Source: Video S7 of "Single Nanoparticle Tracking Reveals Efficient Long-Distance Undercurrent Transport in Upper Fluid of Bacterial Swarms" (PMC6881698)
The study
The authors spray 40 × 84 nm PEG-coated gold nanorods onto swarming wild-type Bacillus subtilis 3610 on wet agar, and track single nanorods as tracers of the thin swarm fluid. Imaging is by inverted darkfield microscopy (20X objective, colour camera) near the edge of the swarming monolayer.

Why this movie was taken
It accompanies the comparison of nanorod motion with the movement of the bacteria. It is a computed map, not a raw image: particle image velocity (PIV) analysis of the moving bacteria. Arrows are local velocity vectors: black are PIV vectors, orange are interpolations. Background colour is vorticity: blue is clockwise spin, red is counter-clockwise. Darker shades presumably mean stronger spin, but this is not stated. Single panel; the raw image is not overlaid, and no bacteria or nanorods are marked in the frames supplied. Scale bar (bottom right) 10 µm. No clock is printed, and the movie's frame interval is not stated.

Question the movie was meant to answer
How are local flow direction, speed and rotation arranged across the swarm, and how, if at all, do they change over time?

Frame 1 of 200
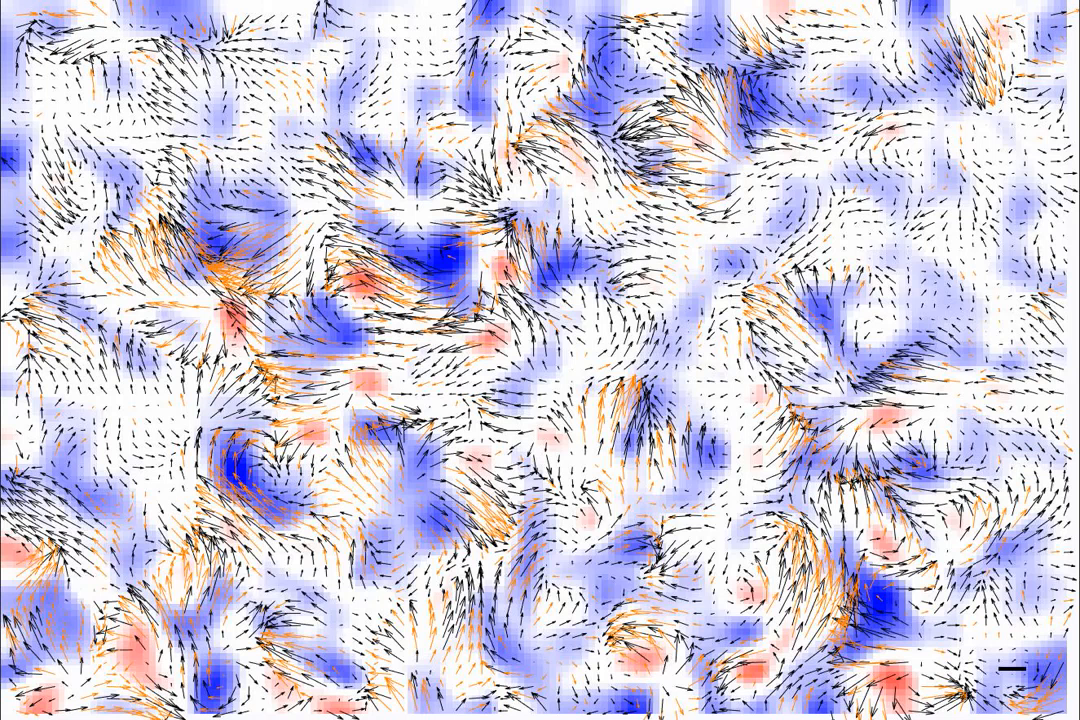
The swarm here is a thin, wet film of *Bacillus subtilis*, a near-single layer of rod-shaped cells pushed forward by rotating flagellar bundles. In dense swarms generally, steric contact and hydrodynamic coupling align neighbours into short-lived rafts, jets and whirls [PMC6419441]. The moving cells also stir the film around them, and the study tests that by tracking nanorods in the fluid. This map supplies the bacterial half of the comparison: where cells move, how fast and with what spin. Neither individual cells nor fluid velocity can be read from it.

The swarm is already in vigorous, disordered collective motion. Groups of cells stream together over tens of micrometres, several cell lengths, yet no single heading spans the field; there is only a lean, with about two-thirds of the longer vectors pointing partly up the field and about two-thirds partly left. Fast streams border nearly stalled regions, so speed is as patchy as direction. In the close-up, one stream has clockwise rotation along one flank and a counter-clockwise patch along the other, as expected where fast cells shear past slower neighbours. Clockwise shading is far more extensive overall, but the arrows turn clockwise and counter-clockwise over almost equal areas, and slow cells are lightly shaded clockwise too. The excess therefore probably reflects where the shading is zeroed, not a handedness of the swarm. One frame cannot show how long any of these structures last.

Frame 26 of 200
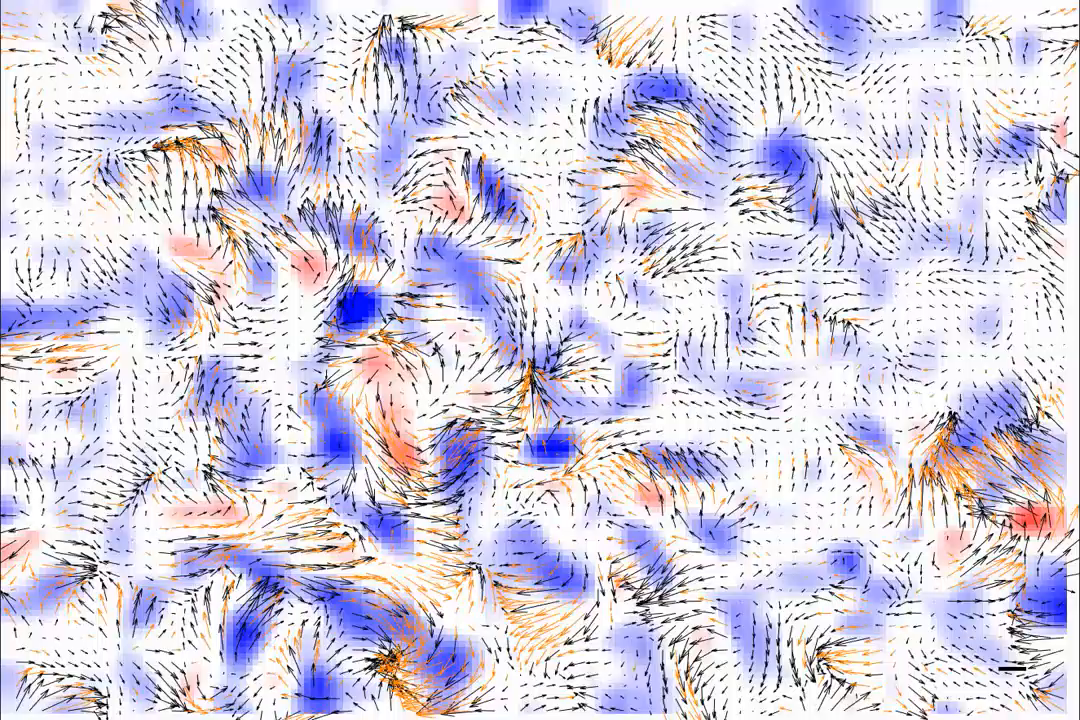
The swarm kept its overall style of motion but replaced nearly every stream and whirl. Structures from the start, such as the curved clockwise stream left of centre, are gone, and new ones stand elsewhere. A long jet that crossed the lower right early on was soon lost, while fast streams later appeared at lower left and the right edge. Much of the upper and middle right is now comparatively slow. Even adjacent frames share only a little of their spin pattern (correlation about 0.17), so most features are short-lived relative to one frame step, although PIV errors also lower that figure; without a frame rate, their lifetime in seconds is unknown.

Cells probably join and leave rafts through collisions and realignment, with flagella supplying continuous drive, so local order keeps forming and breaking. Many of the fastest vectors are interpolated, making peak speeds and points of apparent convergence less certain.

The clockwise shading persists through this turnover, while the arrows keep turning both ways over equal areas, about a fifth of the field each. That is what a constant offset in the shading would produce, and it gives no sign that the cells prefer one direction.

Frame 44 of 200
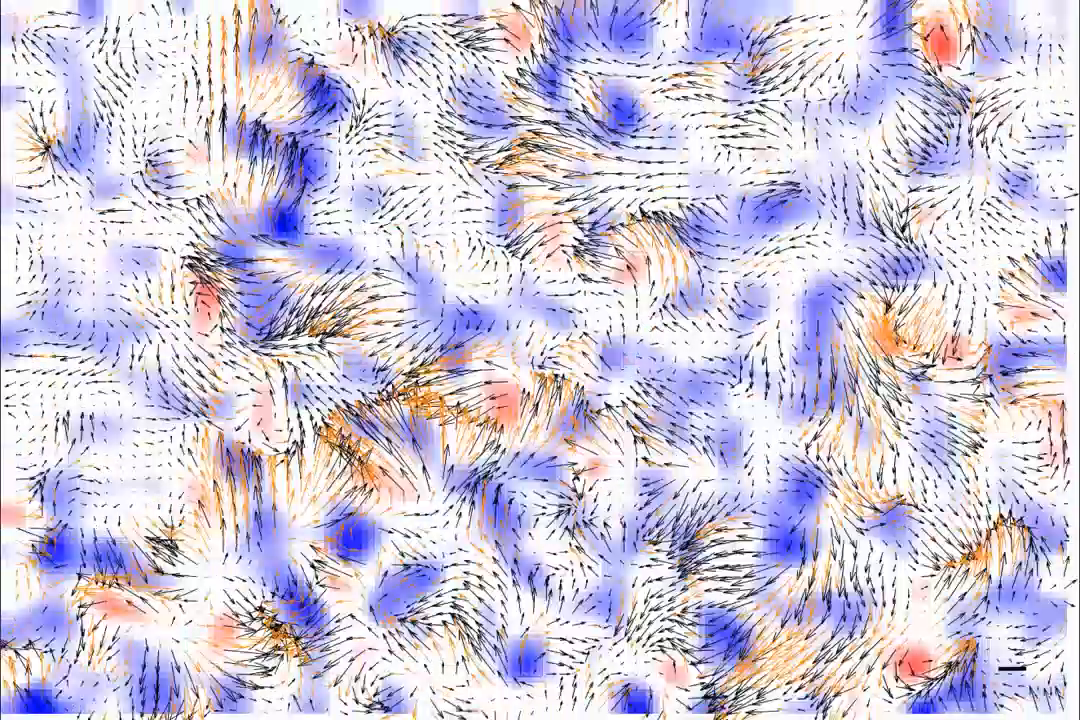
The swarm's cells kept rearranging, and fast collective motion spread into areas that had been quiet. The upper and middle right, slow in the last note, speed up, and the middle right now carries long vectors, so those cells were not permanently stalled or stranded. Probably their flagella kept turning while crowding or mismatched headings cancelled net motion, until neighbours aligned or a passing raft swept them along. The map alone cannot separate these possibilities, and vector scaling between frames is unknown.

Lifetimes differ. A round clockwise whirl formed just left of centre and dispersed within a few frames, whereas a broad stream heading up the field below centre appeared late and is still recognisable now. Its leading edge ends abruptly against slower or differently directed cells, as expected if a raft runs into neighbours, but many vectors there are interpolated and cross irregularly, so this front is uncertain.

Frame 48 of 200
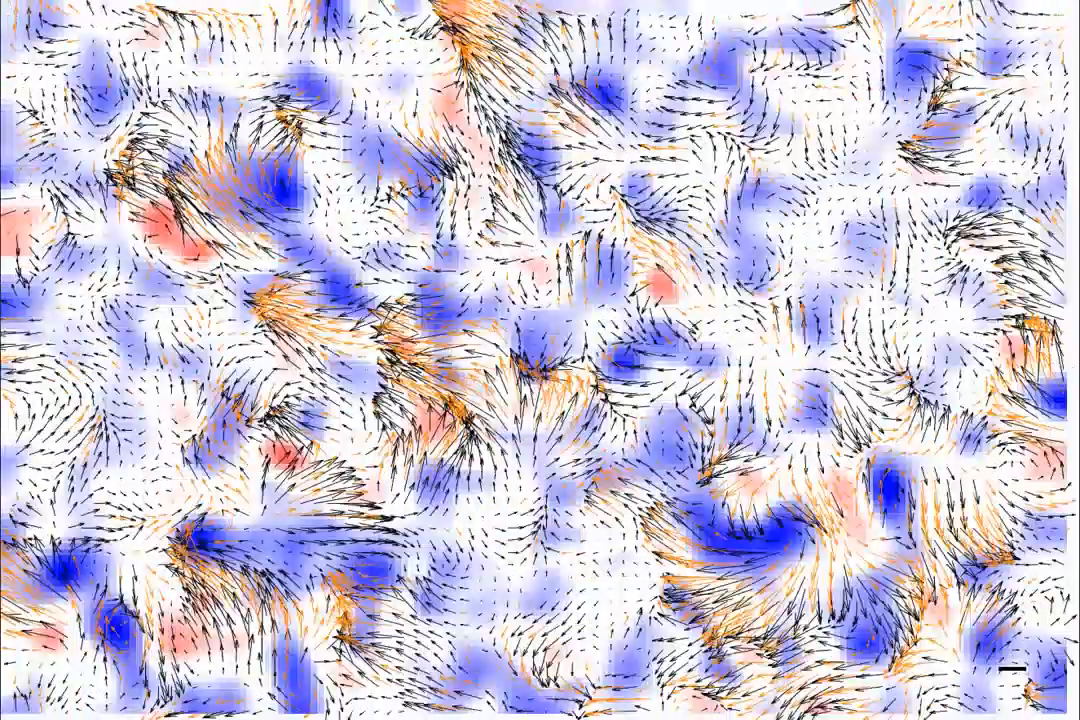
The cells' streams are being remade at different rates. The upward-moving group below centre first lined up into a broad arc, with many directly measured vectors along its front, so the abrupt leading edge I called uncertain looks more credible. One frame later that front had broken up, leaving only weaker upward motion, probably as cells met neighbours with other headings and lost alignment.

Left of centre, a leftward stream strengthened as the front failed, curved, and is now fragmenting. Its upper flank carries a strong clockwise band against slower cells, while the opposite flank shows only weak, scattered counter-clockwise patches. Shear explains the opposite signs, but not why one side dominates: the stream's curvature, a sharper upper boundary or an offset in the vorticity display could all contribute.

Meanwhile, cells at lower right gathered into fast motion beside a curved clockwise band. Activity therefore moved around the swarm rather than dying out, consistent with continuous flagellar drive.

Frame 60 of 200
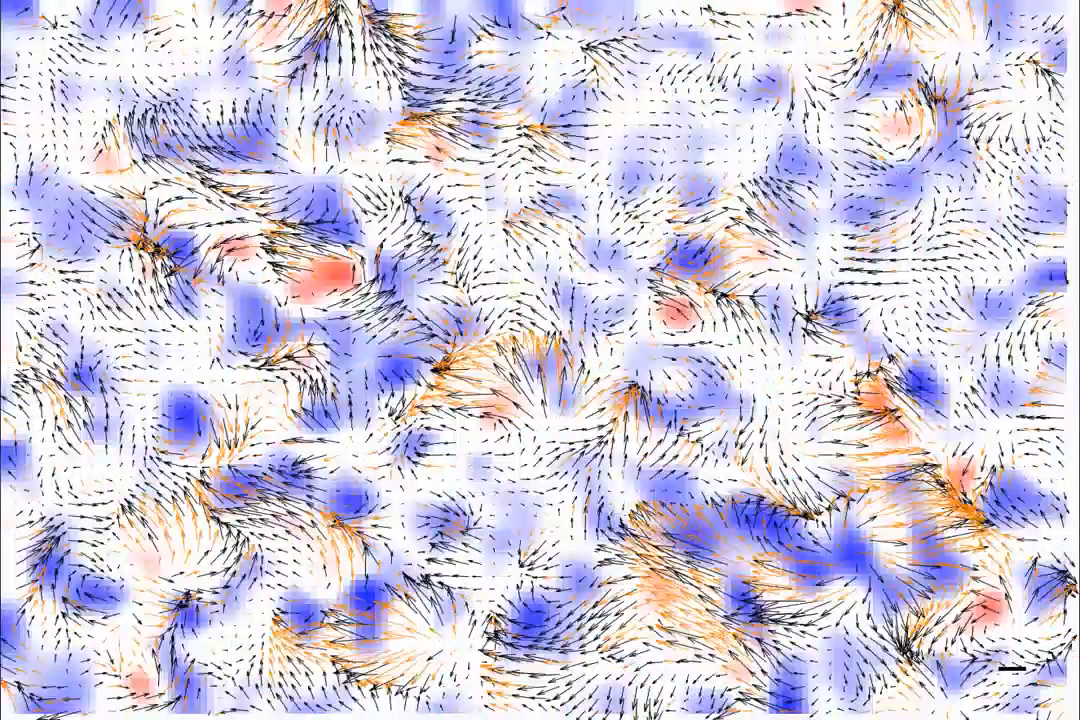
The swarm's cells separate two timescales here: individual streams are lost quickly, while a fast-moving neighbourhood lasts longer. The leftward stream left of centre, already fragmenting, loses its long clockwise flank almost at once. Cells there then form several brief streams and small whirls, none traceable through the interval.

Toward the right and lower right, by contrast, cells keep producing fast motion, though its position, heading and rotation keep changing. A compact clockwise whirl appears late, and the cells now form a broad, fast, irregular band with several clockwise patches. This qualifies my picture of activity simply moving around the swarm.

Perhaps cells there are locally more crowded, better aligned or in a wetter film, so rafts reform after each collision; none of this is measured. The many interpolated vectors leave another possibility: fast or poorly matched cells may repeatedly defeat PIV there, exaggerating both speed and turnover.

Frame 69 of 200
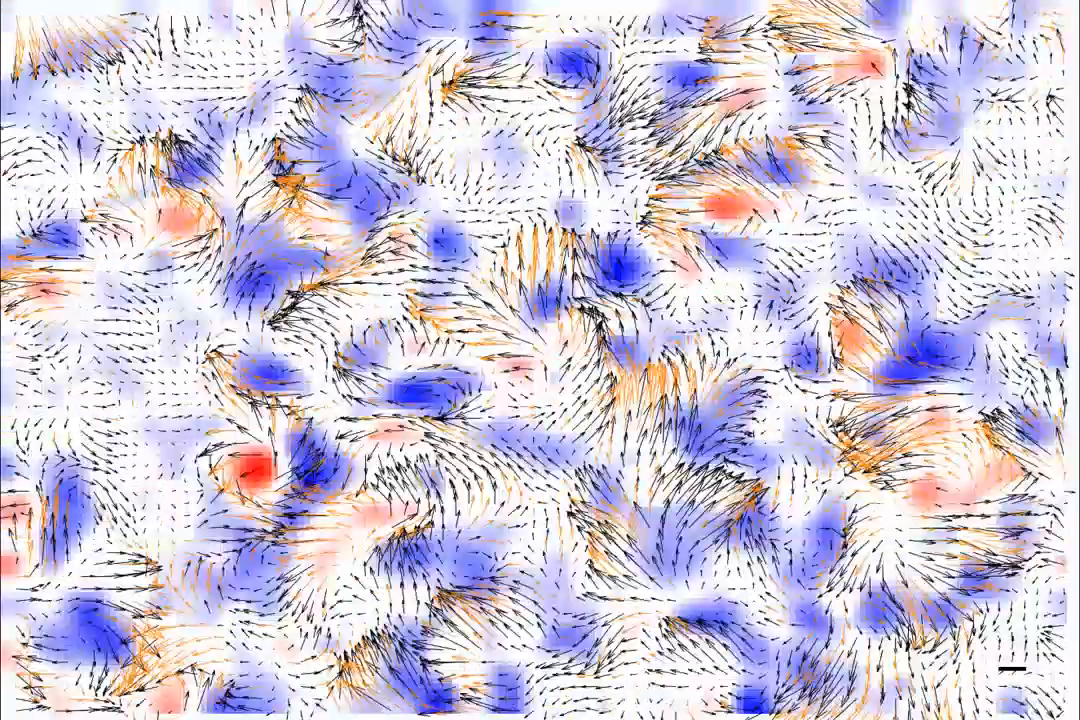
The swarm's cells briefly form a clear counter-clockwise whirl. Right of centre in the upper field, a broad curved stream closes into a nearly round whirl with a counter-clockwise core and a clockwise arc along its outer edge, where turning cells probably shear past slower neighbours. The ring opens almost at once. Its core stays strongly counter-clockwise for one more frame, nearly fades, and then a strong counter-clockwise patch stands at the same place again now. Rotation therefore recurs where the stream was lost, but the gap means it may be a second patch and not one that survived.

At right, cells keep making fast motion, and late on a clockwise patch repeatedly sits above a counter-clockwise one, the pairing expected across a leftward stream. This supports a persistent active neighbourhood, although many vectors there are still interpolated.

Lower left of centre, clockwise rotation recurs while its surroundings reorganise, and a compact counter-clockwise patch finally appears beside it. It may be one drifting whirl or several successive ones. Probably collisions break rafts apart while flagellar thrust and alignment rebuild them.

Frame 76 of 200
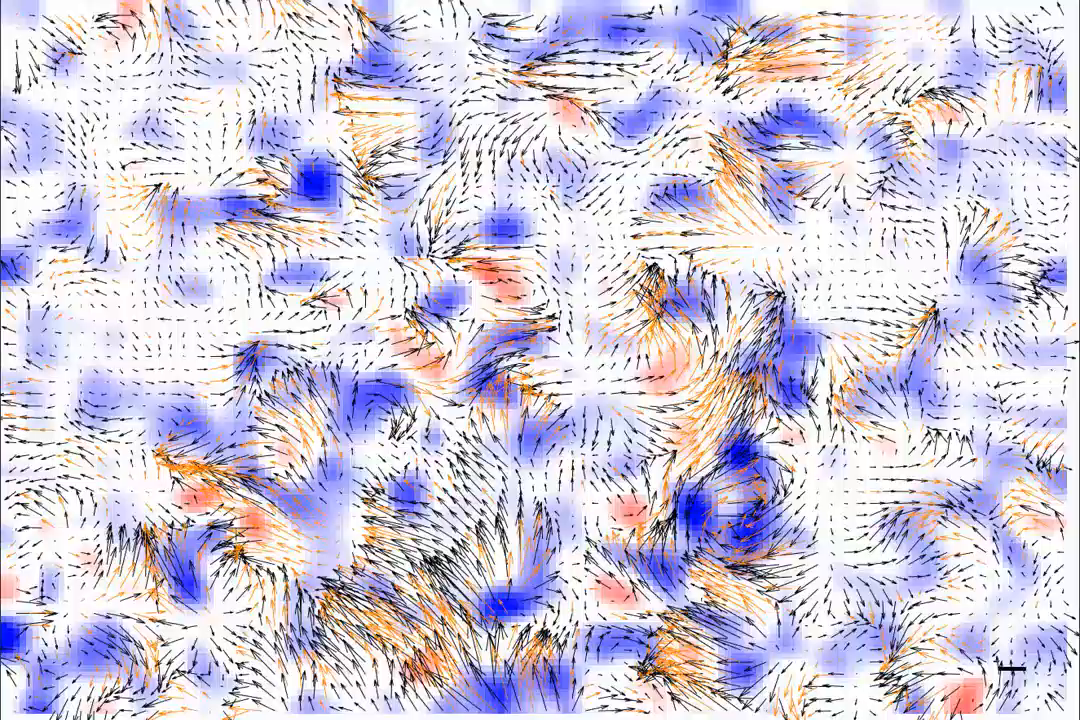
The swarm's cells sustain two fast groups in this interval. One is a stream up the field just right of centre, the clearest recurrent pathway so far. It strengthens, curves, weakens and then surges again, now with many interpolated vectors. When it is strongest, counter-clockwise patches lie on its left flank and clockwise bands on its right, the opposite spins expected where a jet shears past slower cells. Clockwise rotation keeps reappearing near its base and is now a compact, patchy whirl, perhaps because following cells turn into slower neighbours. Continuous flagellar thrust and alignment with cells still moving upward could rebuild the stream, though successive unrelated rafts remain possible.

The other lies below centre, where cells speed up early and keep streaming left or up and left through several changes of outline. This group surges at the end into a broad, fast mass, indicating renewed local alignment or, less interestingly, a PIV mismatch.

Both notable counter-clockwise cores from the last note are soon lost, so their persistence was limited. Cells farther right also slow, so the active neighbourhood I called persistent was temporary.

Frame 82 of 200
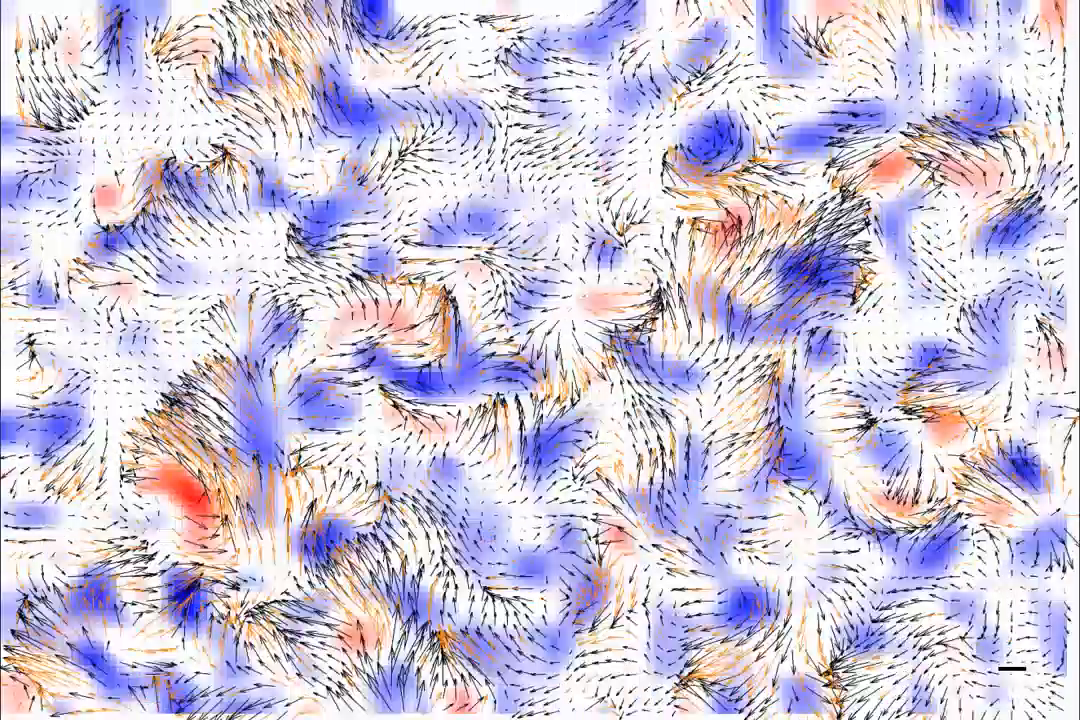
The swarm's cells sustain one clockwise whirl long enough to follow it as a single structure. The patchy ring at the base of the upward stream tightens into a compact whirl, stays recognisable while changing shape, then splits into small patches and disappears. The stream beside it breaks up at about the same time, suggesting that the two were mechanically linked: the stream's shear may have helped turn the whirl, while circling cells fed the stream. Timing alone cannot prove this.

The broad group below centre also keeps moving upward over several frames before weakening, so it was probably a real raft rather than the PIV mismatch I allowed for.

Cells at lower left now form a new fast group, with strong counter-clockwise spin on its left flank and a clockwise band on its right, as expected for an upward stream. Flagellar thrust apparently keeps rebuilding order elsewhere as older structures fail.

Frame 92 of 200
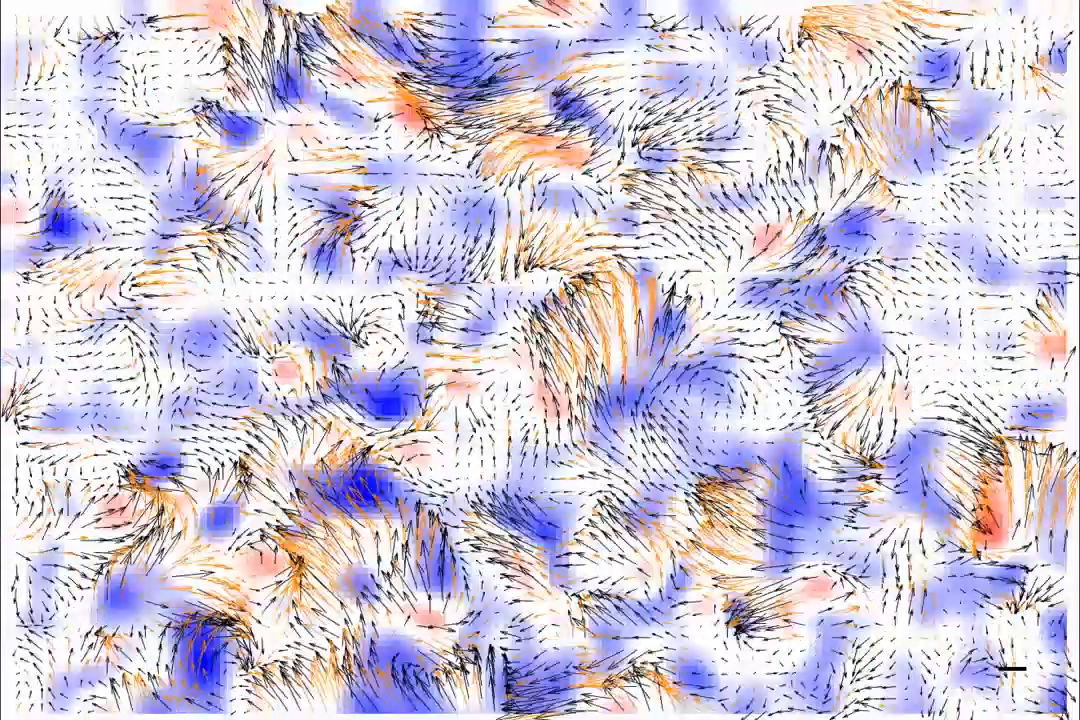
The swarm's cells lose the fast group at lower left almost at once, with its strong counter-clockwise flank vanishing before the stream itself. Spin depends on sharp speed contrast between neighbours, so it probably fades as slower cells are swept along or as the raft's edge breaks up.

Just to the right, cells then keep up fast, mainly up-and-leftward motion through the rest of the interval. Its outline and patches of spin keep changing, but clockwise rotation recurs along its upper or right side and counter-clockwise patches appear at its lower left, consistent with shear. Flagellar thrust may keep feeding one poorly ordered raft, or successive rafts may share a heading; interpolation leaves this open.

Elsewhere, cells speed up along the upper field, and a new upward stream appears at centre late on, also heavily interpolated. These headings are not only local: about 60% of the longer vectors across the field point partly up and about 60% partly left. This weak shared lean may reflect net swarm advance, or drift of the film or stage, but the swarm edge's direction is not given.

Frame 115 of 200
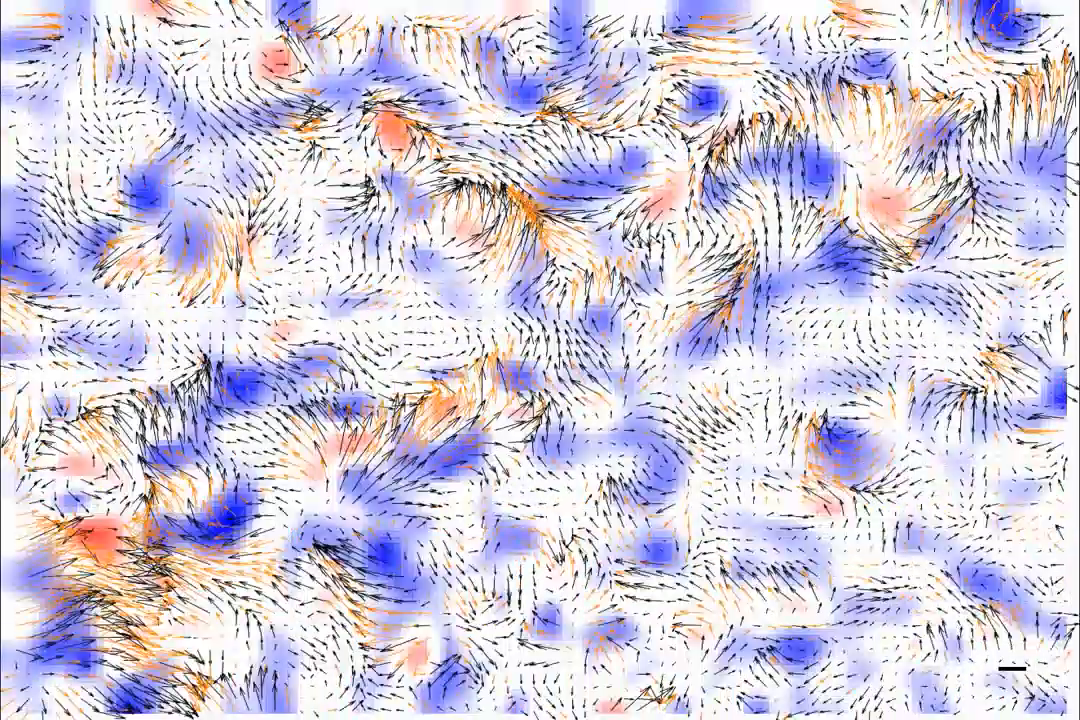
The swarm's cells briefly organise into the largest coordinated stream in this region so far. The fast up-and-leftward motion left of centre in the lower field expands into an arc spanning roughly 100 µm: cells run up the field, then bend left. Its upper edge is clockwise against slower cells, and a strong counter-clockwise patch appears inside the bend, consistent with shear plus turning.

The cells then straighten into a broad upward group with an abrupt front, before a slow pocket opens within it. What remains on the pocket's left still heads up and left, with clockwise rotation along the border. Such continuity in place and heading favours gradual remodelling by flagellar thrust and alignment over unrelated rafts, although interpolation is heavy.

By now the arc has fragmented, and fast, poorly resolved motion sits farther toward the lower-left corner. The upward streams at centre and right edge were lost early, so longevity is local.

